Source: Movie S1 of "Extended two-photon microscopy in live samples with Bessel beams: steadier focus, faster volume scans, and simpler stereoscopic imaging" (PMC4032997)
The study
The authors add an axicon (conical lens) and a lens to a two-photon microscope, so that excitation is a long thin line (Bessel beam) instead of a small spot, and try it on several neuroscience samples.

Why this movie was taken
It tests the method on thick live tissue. It shows an acute slice (cut at 300 µm) of adult mouse cortex loaded with Fluo-4 AM, a dye that is brighter when calcium rises. The bath was switched from standard to high-potassium solution every 60 s to stimulate activity; switches are not marked in the frames. Single panel, greyscale, showing (F-F0)/F0, the change relative to a baseline averaged from the first 20 images of each sampling epoch, so it is not raw brightness. Frames were Gaussian-smoothed and contrast-adjusted. Each is one x-y scan merging about 54 µm of depth, so depth cannot be read. Acquired at one frame per 2 s; no clock is printed. Field 190 × 190 µm.

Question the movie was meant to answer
Does calcium signal change over time in this volume of tissue, where and when, and how do different places compare?

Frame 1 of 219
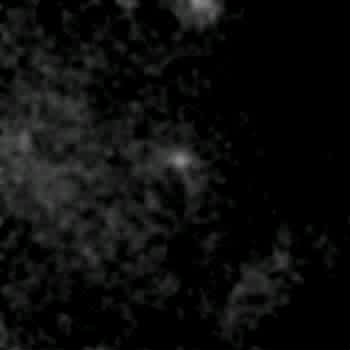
The tissue is a living slice of adult mouse cortex, where neuronal cell bodies, astrocytes and blood vessels sit in a dense felt of dendrites, axons and glial processes. Cells take up Fluo-4 AM and cut off its ester groups, which traps the dye inside. Neurons and astrocytes can both load, but in other slice work this dye favours glia, whose calcium signals are large and slow, while neuronal signals are much smaller (PMC11727817); a bright cell here is therefore more likely an astrocyte, though not proven to be one. At rest, pumps and exchangers hold cytosolic calcium near 100 nM. Raising potassium outside should depolarize neurons, open voltage-gated calcium channels and release transmitter, while astrocytes may follow through transmitter receptors or their own depolarization. Returning to standard solution should let the cells repolarize and clear the calcium.

At this moment most of the tissue lies close to its baseline, with only weak, patchy signal across one half of the field. A compact spot about 10 µm wide, probably a soma or part of one, stands above its surroundings, as does a larger patch at the field's edge; a fainter, irregular group lies apart from them. The opposite side is almost black, meaning no measurable rise there: quiet cells, poor loading or little tissue would look alike. Because this frame probably belongs to the baseline average, these small differences may be spontaneous activity or noise, and cannot yet be called a potassium response.

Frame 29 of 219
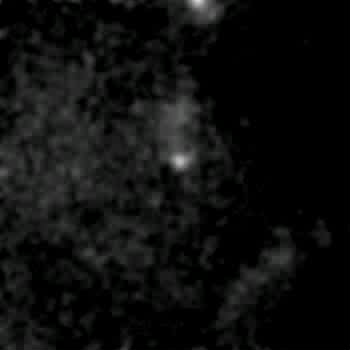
A small group of cells or processes raises its calcium while most of the tissue stays near rest. The compact spot was already in a transient at the start: it faded into its surroundings within about 10 s, returned weakly by about 38 s, and is now brighter than at first. Just beside it, a diffuse patch some 20 µm across appeared by about 46 s and has since strengthened and spread toward the spot. The patch may be an astrocyte's territory or active neuropil, with store release or calcium entry behind the rise; merged depth prevents saying whether the two touch.

The surrounding tissue shows no matching rise, so this looks more like local, perhaps spontaneous, activity than a slice-wide potassium response, though the switch times are unknown.

The edge patch stays elevated throughout, including the first 20 frames, so my assumption that these set the baseline is doubtful.

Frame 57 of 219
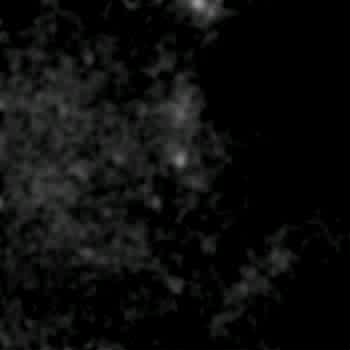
The compact spot and the diffuse patch beside it are cycling calcium on different schedules, so they are probably separate cells or separately controlled compartments. The spot, bright at about 66 s, had fallen sharply by 74 s while the patch stayed strong; it was bright again by 84 s, then declined to its present modest level. The patch was strongest at about 74-84 s and has since weakened unevenly, without going out. This weakens my suggestion that the patch was spreading into the spot.

Repeated rises in the spot could come from bursts of firing that open calcium channels, or from store release in an astrocyte, with pumps and exchangers clearing calcium between them. A loss of focus is less likely with 54 µm of depth merged.

With 60 s switching, at least one solution change should fall within these 112 s, yet the wider tissue shows only flicker. Slow bath exchange, weak loading or little responsiveness could explain that.

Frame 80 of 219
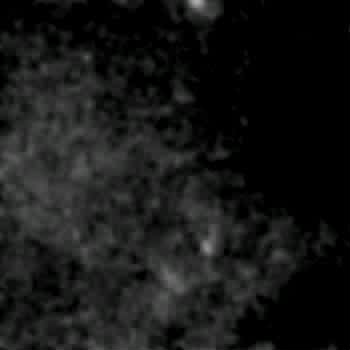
Calcium activity has moved to a different part of the tissue and now involves more of it. The first spot and its neighbouring patch stayed active until about 120 s, then sank into the background by about 136 s, as expected if calcium entry or store release stopped and pumps and exchangers caught up.

Between about 150 and 158 s, a new compact site roughly 50 µm away and an elongated patch near it brightened, while the dim tissue around them rose and filled the gap to the irregular group. Both sites had shown weak signal before, so existing cells or processes probably became more active. The edge patch held its position, which argues against a shift of the whole slice.

This is the best candidate so far for a potassium response: depolarization could recruit neurons, neuropil and astrocytes together. But the first pair has not rejoined, and a local network event or astrocyte wave would also fit. Whether the rise lasts is not yet known.

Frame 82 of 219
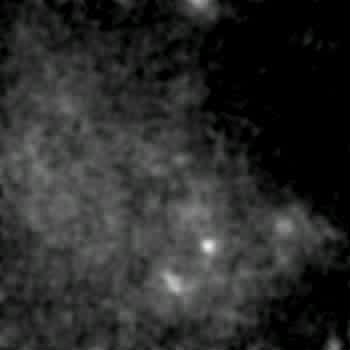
Calcium is now rising together across much of the responsive tissue, which strengthens the case for a shared drive such as potassium depolarization. The compact site jumped within one 2 s frame and then held near that level, as expected if calcium entry or store release briefly outpaced clearance and then came closer to balance. The elongated patch climbed more slowly and is strongest now. About 40 µm from the compact site, a round spot, possibly another soma, rose within the irregular group and has stayed up.

The diffuse signal between these sites, probably neuropil with out-of-focus cells, also increased over both frames and far beyond them. An astrocyte wave from one site, typically about 10-20 µm/s in other work, would struggle to cover this tissue in 4 s. Synchronous network firing still fits. The edge patch barely changed and the dark side stayed mostly silent, so a uniform brightness shift is less likely, though low signal there could hide one.

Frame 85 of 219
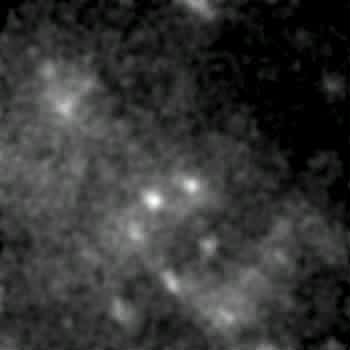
The tissue is now recruiting calcium responders one after another instead of holding a single shared rise. The compact site stays strong until 166 s and falls sharply by 168 s, while several spots of soma-like size appear around it. One about 35 µm away rises faintly, then jumps by 166 s; its neighbour peaks 2 s later, and weaker sites brighten on other sides. The elongated patch narrows and dims, and tissue near the compact site darkens, so clearance there now outpaces calcium entry or store release.

This loose ring of later responders around a fading centre could include a signal passed between astrocytes, perhaps by ATP or IP3, so I dismissed a local wave too quickly. But distance orders the ring poorly: sites 35-41 µm away start anywhere between 164 and 168 s, and one 58 µm away is as early as the nearest. Another site over 100 µm away also brightens from 164 s, and its surroundings follow; one wave front cannot explain that. Shared depolarization that cells answer with different delays, or a second origin, probably contributes.

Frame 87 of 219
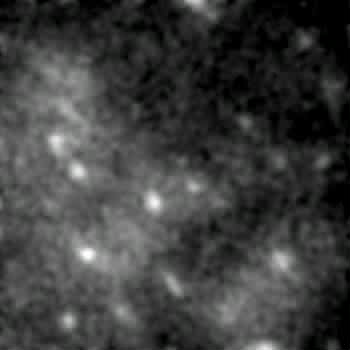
Recruitment is still moving outward while the first responders recover on their own schedules. The original compact site is gone by 170 s, and the cell about 35 µm from it that jumped at 166 s has dimmed to roughly half. Yet that cell's neighbour, which peaked 2 s after it, holds its calcium high, so each cell probably sets its own balance of entry or store release against clearance.

Sites 40 and 60 µm from the original brighten by 170 s; by 172 s others stand out at about 65 and 85 µm, one jumping from barely visible in a single frame. That order gives some support to a spreading signal. Near the distant second site, a spot 20 µm away rises at 170 s, and another 37 µm away appears by 172 s, fitting a second origin. Staggered answers to shared depolarization remain possible.

Faint spots now show on the dark side, one over two frames, so that side probably contains some loaded, responsive cells.

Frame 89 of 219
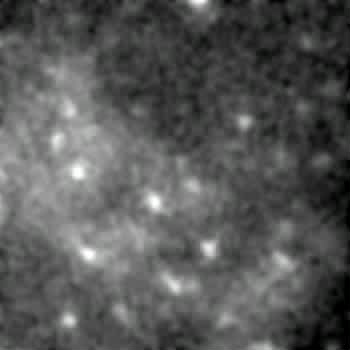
Calcium is now rising as a broad, shared background while individual cells keep joining. Between 172 and 176 s the diffuse signal, probably neuropil with many overlapping processes, strengthens in the already active half and also lifts much of the formerly dark side. One small responder there, faint at 172 s, brightens by 174 s and holds, adding to the evidence for loaded, responsive cells on that side. The far margin stays nearly black, so a uniform brightness shift alone does not explain the rise.

In the dim gap between the two active groups, the original compact site, lost at 170 s, returns as a faint ring at 174 s and jumps to near its first height by 176 s, about 40 µm from a bright responder in each group. The cell that led this episode therefore clears its calcium and is driven again within some 16 s of its first jump, so it was not exhausted, and repeated firing or a second store release is probable. My reading of recruitment as simply moving outward is too narrow: shared depolarization with cell-by-cell thresholds now fits better, because it can re-drive a cell behind the supposed front.

Several earlier responders stay bright, so calcium entry or release probably still offsets clearance in them, while the second-origin site weakens.

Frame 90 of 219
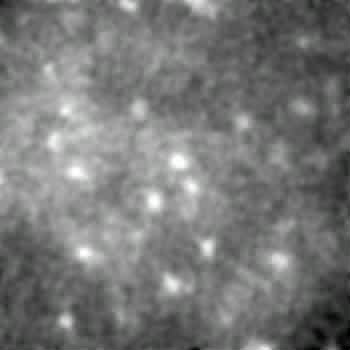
The neuropil of the formerly quiet half now makes the largest step of a calcium rise that began there by about 170 s. In 2 s its diffuse signal nearly doubles over a stretch well over 100 µm across, including part of the margin that was nearly black. A 10-20 µm/s astrocyte wave could not add that much so quickly over such an area, so shared potassium depolarization or synchronous firing, opening calcium channels in many processes at once, fits better. A spreading depolarization, which high potassium can trigger and which runs at about 37 µm/s in mouse cortical slices (PMC12136302), is also possible.

Individual cells still cross threshold separately. One cell-sized site jumps from faint to among the brightest as its neighbour 15 µm away strengthens; it lies where the compact spot of the first two minutes cycled, so that cell now rejoins after some 40 s in the background, late in the sequence although it was the most active before. Another, about 35 µm away, rises from barely visible, and one deep in the quiet half brightens. Poor loading therefore cannot explain most of that side's earlier silence. One corner stays black and the tissue near it hardly rises, arguing against a uniform brightness change. Most earlier responders remain high.

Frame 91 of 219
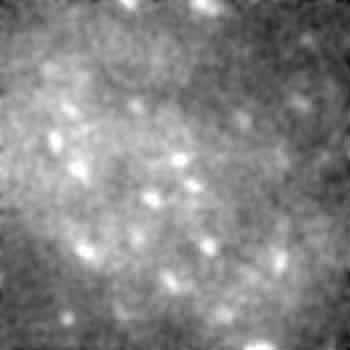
Calcium is now diverging between regions: the core of active neuropil keeps gaining while part of the newly recruited tissue already slips back. Diffuse signal strengthens around the brightest cells and reaches into the previously black corner, so depolarization probably still drives calcium entry into many fine processes there. In the upper part of the quiet half, the neuropil and two cell-sized responders dim modestly, as expected if entry there was brief or weak and clearance caught up. Opposite changes within 2 s argue against a uniform brightness shift, although the dimming is small enough to include flicker.

The half that joined last is thus the first to turn back, and the corner is not permanently silent.

Recruitment continues: a faint site gains signal about 25 µm from an edge responder that also strengthens, and another becomes distinct between bright cells. Most established responders stay high, so their calcium load outlasts the neuropil's fluctuations.

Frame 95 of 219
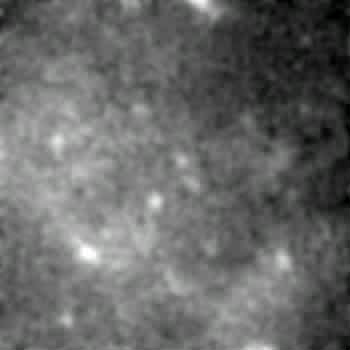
The tissue is now recovering: across most of it, calcium clearance by pumps, exchangers and store uptake has overtaken entry or release. Between 180 and 188 s the neuropil dims, most in the formerly quiet half, which falls back toward black. Repolarization, channel inactivation or the end of a firing episode could each explain this; a return to standard solution is plausible, but its timing is unknown.

The cells do not switch off together. Some responders lose most of their signal by 182-184 s, others fade stepwise, and a central one stays distinct but weaker. One cell stays bright throughout, while a responder about 45 µm away sinks into its surroundings, so sustained entry or slower clearance is probably specific to that cell. The neuropil in the nearby corner does not dim and may rise slightly, arguing against bleaching or a uniform brightness drop.

I was wrong that established cells outlast the neuropil: many fade while diffuse signal persists around them. Such quick recovery also weakens spreading depolarization, which usually keeps calcium high for longer.

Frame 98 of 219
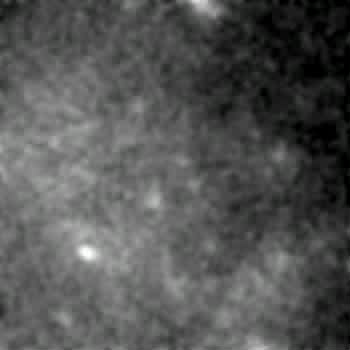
Clearance continues to win across the tissue, and the cells are now returning toward rest faster than any new ones are recruited. The neuropil dims gradually from 188 to 194 s, while single cells follow their own courses. One responder on the active side loses nearly all its signal within 2 s, the central cell fades over the whole 6 s, and another small one holds until 192 s before weakening. Different calcium loads, buffering or pump capacity could produce these differences.

One cell about 45 µm from the central one still stays bright, although clipping at the top of the display could hide a slow decline. The faint extension beside it fades first. If that is its process, its high surface-to-volume ratio would help pumps empty it sooner than the soma, but it could be separate neuropil.

A thin, curved structure, probably a process, stays visible until 192 s and then dims, so brief local activity may continue during recovery. Whether this ends the high-potassium phase remains unknown.

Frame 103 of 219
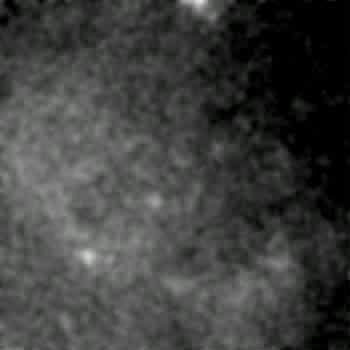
Recovery has become slow and graded, with no lasting new responder between 194 and 204 s. The neuropil keeps dimming, most in the formerly quiet half, where black spreads inward from the margin; the opposite half keeps a modest signal. Neurons usually clear a brief calcium load within seconds, so a decline now lasting over 20 s probably follows entry that tapers off, as gradual potassium washout or waning firing would produce. Slow astrocyte clearance or some bleaching could add to it.

The long-lasting bright cell finally weakens, clearly by 204 s, so its entry or release is also losing to clearance. An edge responder on the active side fades out by about 202 s. The central cell, which I described as fading, instead settles at a low, fairly steady level, probably with a small residual influx. The patch at the opposite edge dims by about 15%, close to the active half's 18%, while its excess over the tissue around it hardly changes. It had also more than doubled by the 180 s peak, so the slice-wide response probably reached it too, largely as neuropil signal merged over a steadier source.

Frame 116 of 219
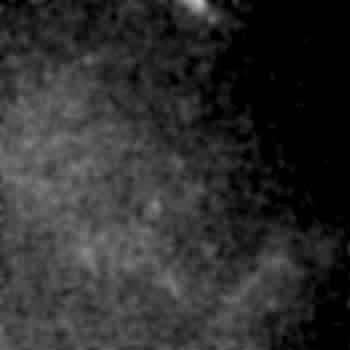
The tissue is still settling toward rest, but in two stages, so my picture of one gradual decline was too simple. The neuropil of the active half roughly holds its level from 204 to 216 s, then dims through 230 s as black spreads further into the formerly quiet half. A plateau means influx and clearance were nearly matched; the later fall probably reflects further potassium washout or waning firing, with some bleaching possible.

The long-lasting bright cell is now almost lost in the neuropil. It weakens from 208 to 216 s, partly recovers by 222 s, then fades, so residual bursts or store release may have briefly slowed its recovery. The central cell stays faint but distinct, supporting a small continuing influx.

An oblique band near the late-joining corner outlasts the darker tissue beside it, but it loses about a quarter of its signal over these 26 s, a little faster than the active half, and the edge patch loses about a sixth. Both therefore share in the general clearance from different starting levels. No new responder persists, giving no sign of another potassium response yet.

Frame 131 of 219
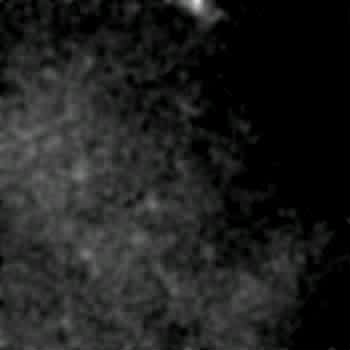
The tissue continues its slow return toward rest. Neuropil in the active half nearly holds its level until about 240 s, then dims unevenly through 260 s, while the formerly quiet half sinks further into black. Clearance probably leads again after another near-balance with residual influx, though bleaching could add to so slow a fall.

I was too quick to call the long-lasting bright cell almost lost: it stands out again at 244 s and remains a small, distinct spot at 260 s. The central cell also persists, so both probably keep a slightly raised calcium level, although greater dye loss from the surrounding neuropil could sharpen the contrast. The oblique band near the late-joining corner fluctuates, then is weaker and more diffuse by 260 s.

No broad recruitment recurs. If the rise at 150-158 s followed a potassium switch, alternating 60 s phases should bring the next near 270-280 s, so silence now does not count against that explanation.

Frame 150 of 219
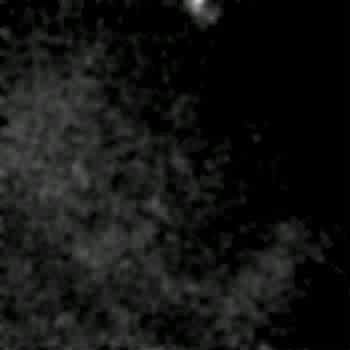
The tissue passes the window in which I expected another potassium response without recruiting its cells again. Neuropil across the active half is about a tenth brighter at 264-270 s, then dims through 298 s as black spreads inward. All regions lift together and no more than in the single-frame flickers of recent minutes, so this is not good evidence of a muted response, and none of the stepwise jumps of 150-180 s recurs. A regular 60 s potassium drive is therefore less well supported as the sole cause of that episode; inactivated channels, depleted transmitter or stores, or slow bath exchange could still have suppressed a second response.

The elongated patch that helped lead the first episode shows a weak compact brightening at about 266 s and is lost by 280 s, so local calcium entry or release may still occur there, though the change is close to noise. The two persistent cells are now only faint and blurred, suggesting their residual influx is ending, with bleaching possibly contributing.

The oblique band stays above the dark tissue beside it but fades at the same rate as the active half. Its 20 µm width and cross-bars about 10-15 µm apart, present since the start, would fit a blood vessel with mural cells or astrocyte endfeet better than plain neuropil, though no marker shows this.

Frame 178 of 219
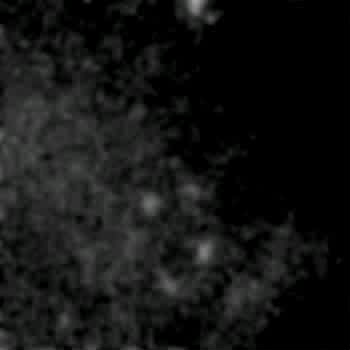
Individual cells have resumed calcium activity at staggered times, while the neuropil adds only a faint lift near 330-336 s. The elongated patch brightens at about 308 s, a central cell at 314 s, two cells on the active side by 318 s and another by 322-324 s. A round cell-sized responder jumps at 328 s, and another, about 40 µm from it, at 348 s. Several stay elevated for 20-40 s, longer than one brief calcium transient in a neuron usually lasts; astrocytes of rat cortex in vivo have calcium spikes averaging about 25 s wide (PMC387267), so astrocyte store release is the better guess, with repeated firing possible.

Neighbours 23 µm apart start about 14 s apart, and the scattered order shows no single travelling front. All seven sites also responded in the first episode, the last to join now being the compact site that jumped first then. The same small set of cells is therefore the readiest to respond, but in no fixed order. Without a broad lift of neuropil, local or spontaneous activity fits better than strong shared depolarization, though weak or delayed potassium exposure could push only the most excitable cells past threshold.

The 328 s responder lies where the faint central cell was, so I was probably wrong that its calcium activity was ending. The formerly quiet half remains silent apart from its oblique band.

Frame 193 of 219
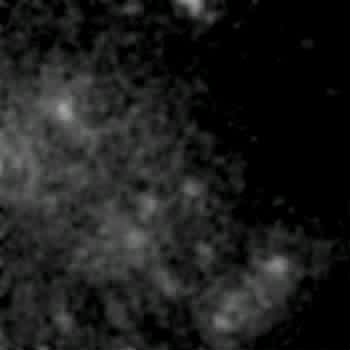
The tissue shifts from scattered single-cell activity to a wider calcium rise that again includes neuropil. Until about 374 s the earlier responders mostly wane: the brightest one fades stepwise, so clearance outpaces its entry or release, while the central cell weakens but persists.

Neuropil at the active edge strengthens gradually from about 368 s. By 380 s a patch roughly 30 µm across with a brighter core flares, then partly fades by 384 s, as a compact site nearly 80 µm away jumps with a surrounding halo. The oblique band brightens too, with two compact spots about 40 µm apart. The haloed cores could be astrocytes with their processes, or somata within active neuropil.

Separated sites rising within seconds, while the central cell between them does not, fit shared depolarization with cell-specific thresholds better than one travelling wave. The earlier staggered activity may therefore have been a prelude to a delayed potassium response, although synchronous firing remains possible. Most of the formerly quiet half is still silent.

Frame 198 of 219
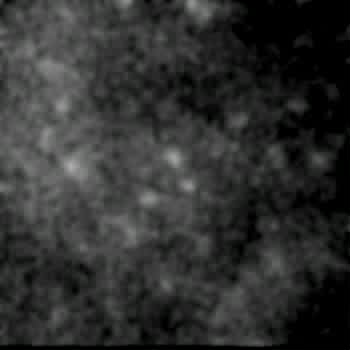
The tissue is now entering a second broad calcium rise, with cells and neuropil joining on both sides. At the active edge, the compact site that flared at 384 s dims, a neighbour about 20 µm away brightens by 388 s, and a third, another 20 µm on, by 390 s. These are the same three cells that joined in the same order at 164, 170 and 172 s, so a fixed local path or a fixed ranking of thresholds probably sets their sequence. But a cell 55 µm from the third jumps in the same frame, at the site of the compact spot active in the first two minutes, so shared depolarization with separate thresholds probably contributes.

The formerly quiet half follows: a spot at its border rises from 388 s, another deeper in by 392 s, and diffuse signal spreads around them by 394 s. In the oblique band the two bright spots fade while the diffuse signal slips by less than a tenth, so its cells have turned toward clearance before the rest of it. The tissue shifts a few micrometres, which could distort F/F0 locally but hardly explains these opposite changes.

Cells recruited in both broad rises are joining about 210-220 s after their first turn. That is short of two full 120 s cycles, so it fits a regular potassium drive only if the delay after a switch varies by some 20 s, and the missing response at 270-280 s remains unexplained.

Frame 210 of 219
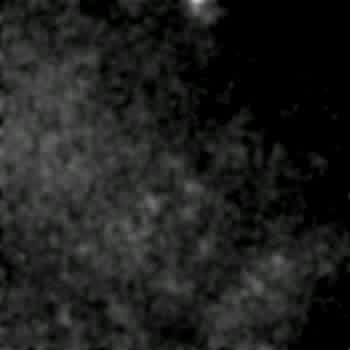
The second broad calcium rise peaks, then gives way to clearance. Neuropil lifts furthest into the formerly quiet half at about 398-402 s. One of the three bright central cells is strongest at 398 s, when the active-edge responder dips for a frame, so cells still peak separately. From about 406 s the diffuse signal falls. The formerly quiet half goes dark first, its spots having largely sunk into the neuropil by 402 s, as expected if entry there was weaker or clearance faster. The edge responder holds until 410 s and is lost by 414 s; two central cells remain faintly visible at 418 s.

The first episode also rose for some 30 s and lost its signal first in this half, although this peak reaches only about half the earlier level in the active half. The repeat supports a shared drive, but both rises ended sooner than a 60 s potassium phase, so channel inactivation or an ending burst of network firing probably contributes. The edge patch brightens with this rise and fades with it, by about a third from 398 to 418 s, so it takes part and cannot serve as a steady reference. Against a uniform brightness loss, the oblique band loses only about a tenth over the same 20 s, while the active half loses nearly a third.

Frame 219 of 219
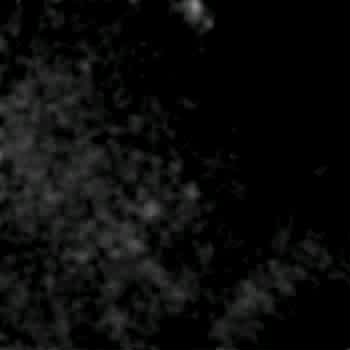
The tissue is clearing calcium again after its second broad rise, and the movie ends before it reaches an even resting state. Neuropil in the active half keeps dimming from 418 s to the end, with a further drop between 434 and 436 s, while the formerly quiet half goes almost wholly black apart from its weakening oblique band. A similar slow tail followed the first episode, so tapering influx as potassium washes out or firing wanes is probable, with bleaching possibly adding to it.

Two central cells about 23 µm apart outlast the neuropil around them. One is the more distinct at 432 s and the other at 436 s, so each probably keeps its own small residual influx or store release, although changes this small approach flicker.

The edge patch also dims by the end. The small tissue movement carries it into the field, not out of it, so the loss is probably a real fall in its signal after the second rise. Two broad episodes peaking about 218 s apart suggest a shared drive, but that interval is no whole number of 60 s steps, and without switch times potassium remains unproven as its cause.

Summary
Calcium in this cortical slice reflects a balance between entry through channels or release from stores, and clearance by pumps and exchangers. Neurons, astrocytes and neuropil may all contribute, but Fluo-4 AM favours glia in other slice work (PMC11727817) and many responses here last tens of seconds, so many bright cells are probably astrocytes. Until about 120 s, a compact spot and a neighbouring patch, probably separate cells or compartments, cycle on their own schedules. From about 150 s a broad episode develops: cell-sized responders switch on one after another, the first of them clearing and firing again by 176 s, while neuropil rises in uneven steps. The formerly quiet half climbs from about 170 s, with its largest step at 178 s, and the whole field peaks at 180 s. Clearance leads from about 182 s, with a slow, uneven tail to about 298 s. From about 308 s seven sites of the first episode become active again, staggered over 40 s, with only a faint neuropil lift. A second broad episode builds from about 368 s, peaks near 398-402 s at about half the first one's height in the active half, and declines to the end at 436 s. Cell-by-cell onsets combined with wide neuropil recruitment fit a shared drive met by different thresholds, with local signalling probably adding to it. Potassium could be that drive, but synchronous firing remains possible.

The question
The movie answers partly. Calcium signal clearly changes over time: frames 1, 85, 95, 150 and 219 show near-rest tissue, staggered cell activation, a widespread rise already receding, then dim tissue before and after the second episode (best in frames 198-210). The active half rises more and keeps its signal longer; the opposite half joins late and darkens first; single cells outlast or precede their neuropil. The regional ranking is less secure, because the active half, oblique band and edge patch already stand out through the first 20 frames and again at the end, so loading, fixed structure or baseline normalisation may contribute, and weak signal in the quiet half is cut to black. The edge patch and band do join both episodes. Unmarked switches leave the potassium link unproven, and merged depth cannot assign layers.

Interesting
1. The same cells answer again and again. The two central cells about 23 µm apart at 168 s also respond from 314 and 328 s and are still visible at 436 s, and the spot that cycled in the first two minutes joins both broad episodes late, at 178 and 390 s. They may be unusually excitable cells, probably astrocytes. Fairly sure of the identity, since positions match within about 3 µm; less of the cell type. Tracking over logged switches, with a neuronal or astrocyte marker, would test it.

2. In the first episode distance from the first responder predicts onset only loosely: sites near 40 µm start between 164 and 170 s, and one over 100 µm away starts at 164 s. Yet three cells along the active edge, about 20 µm apart, join in the same order both times (164, 170, 172 s; 384, 388, 390 s). A local astrocyte signal at several µm/s, near the 9-23 µm/s of cultured astrocytes (PMC5640625), could run inside a wider network depolarization, or the cells may keep a fixed ranking of thresholds. Low confidence; faster imaging with tetrodotoxin, glutamate-receptor blockers or purinergic blockers could separate them.

3. The broad episodes peak about 218 s apart, and most cells clearly recruited in both repeat at 212-224 s, with no response at 270-280 s. Full switching cycles should last 120 s, so the interval is about 20 s short of two cycles. Variable bath delay with a skipped cycle, or a slow rhythm of the network itself, could explain it. Low confidence from two episodes; longer recordings with a potassium electrode, and controls without switching, would test it.

